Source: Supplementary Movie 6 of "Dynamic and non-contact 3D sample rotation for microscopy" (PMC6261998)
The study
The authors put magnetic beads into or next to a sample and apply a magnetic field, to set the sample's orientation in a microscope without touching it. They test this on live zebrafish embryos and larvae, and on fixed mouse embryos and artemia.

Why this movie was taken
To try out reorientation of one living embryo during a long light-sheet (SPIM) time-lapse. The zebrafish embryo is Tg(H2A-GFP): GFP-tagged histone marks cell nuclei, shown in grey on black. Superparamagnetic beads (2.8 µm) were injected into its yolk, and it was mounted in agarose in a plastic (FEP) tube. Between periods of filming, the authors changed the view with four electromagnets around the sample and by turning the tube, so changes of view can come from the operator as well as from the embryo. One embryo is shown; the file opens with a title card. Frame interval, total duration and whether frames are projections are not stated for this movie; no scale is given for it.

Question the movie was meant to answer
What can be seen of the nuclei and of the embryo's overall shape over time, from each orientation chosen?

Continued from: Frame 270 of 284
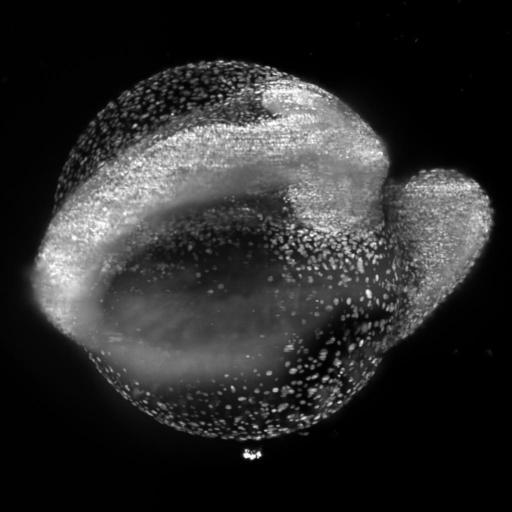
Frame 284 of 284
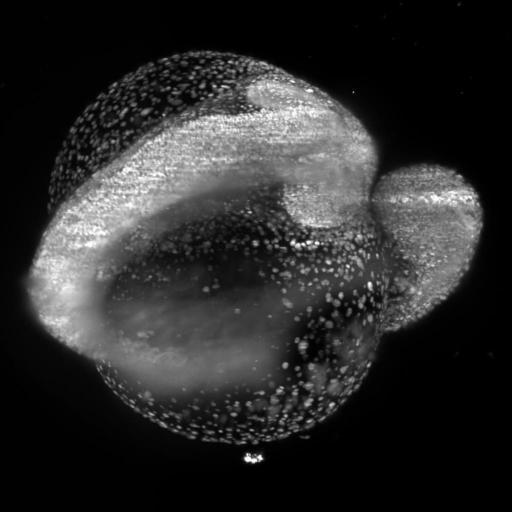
The embryo is moulding its eye rudiments and tailbud. The nearer head lobe pulls into a rounded bulge with a sharp, tightly packed border, and its partner across the axial band also gains a rounded end. This matching change strengthens the reading of paired optic vesicles, probably eye-field cells evaginating and organising into epithelium, although H2A-GFP shows no eye identity.

The projecting lobe gradually swells toward the head and rounds up. Its tapering base shortens and becomes undercut from the yolk, consistent with the tailbud beginning to free itself. The bright stripe across it is probably uneven light-sheet illumination, not a cell layer.

Nuclei on the yolk beside the nearer eye lobe thin out and spread, perhaps as polster cells disperse; a slight roll may contribute. The axial band also gains a sharper border where the flank empties, suggesting continued convergence. Somite boundaries remain unresolved, but this sustained shaping shows that development continued after repeated reorientation.

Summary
The embryo spreads a cap of dividing cells over its yolk, closes it, then gathers cells dorsally to build a body. H2A-GFP reports this only through nuclear positions and chromatin; no clock is given. In frames 49–68, blastoderm nuclei stream outward from the animal pole while becoming smaller and more crowded, with scattered mitoses, so neighbours no longer divide in step. By frame 85 the blastoderm covers about half the yolk. Through frame 124, large leading nuclei, probably yolk syncytial, run ahead of the deep cells. In frames 141–170 the margin closes from around the ring, leaving a small yolk plug. In frames 187–201 cells leave both flanks and pack into the axis. In frames 218–253 head and tail ends approach each other over the ventral yolk, the head folds and the tail end compacts. In frames 270–284 probable paired optic vesicles and a protruding tailbud take shape. Yolk actomyosin and Wnt/PCP signalling drive such movements in zebrafish generally; neither is visible here.

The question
The movie answers it clearly for overall form, but only partly for nuclei and timing. The animal-pole view shows spreading, packed nuclei and scattered mitoses (49–68); the lateral view, the margin and its leading nuclei (85–124); the vegetal view, yolk-plug shrinkage (141–170); the dorsal view, convergence from both flanks (187–201); the ventral view, head and tail ends together (218–253); and the head view, probable eye rudiments, axis and tailbud (270–284). Final plug closure falls between views. Rates cannot be measured without a clock or scale. The embryo also probably turns within views, by some tens of degrees in the lateral and vegetal ones, so the margin's position alone misleads there, and nuclei cannot be followed across the operator's turns. Development continued through the turns, but without a control, normal timing is untested.

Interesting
First, large nuclei run ahead of the deep cells by up to about a quarter of the embryo's diameter (by 121–124), and the deep cells then catch up (162–170). The deep margin's apparent stall and retreat is mostly shared by the whole facing sheet, so it is probably embryo roll; the gap itself is real. It could be normal layer separation or a temporary deep-cell delay. In control embryos, labelled yolk syncytial nuclei kept pace with the blastoderm margin, but ran ahead when epiboly was impaired (PMC2783034), which makes delay worth testing. Membrane and yolk syncytial markers, compared with uninjected siblings, would do so.

Second, the large leading nuclei clump into an arc inside the plug (162). They may be yolk syncytial nuclei towed unevenly, perhaps affected by the injection; in untreated embryos at 60% epiboly, such nuclei were evenly scattered at the enveloping-layer margin (PMC7058935). Clumping is clear, identity likely, cause a guess. Label yolk syncytial nuclei by dye injection into the yolk, image actomyosin and microtubules, and compare embryos without beads.

Third, in frame 284 nuclei on one side of the axis are fairly evenly spaced, whereas beside the nearer eye lobe and over the opposite yolk they are more uneven in size and spacing. This could be a mixture of enveloping layer, yolk syncytium and dispersing polster, or simply oblique viewing; I am moderately unsure. Enveloping-layer and hatching-gland markers, imaged from both sides, would decide.

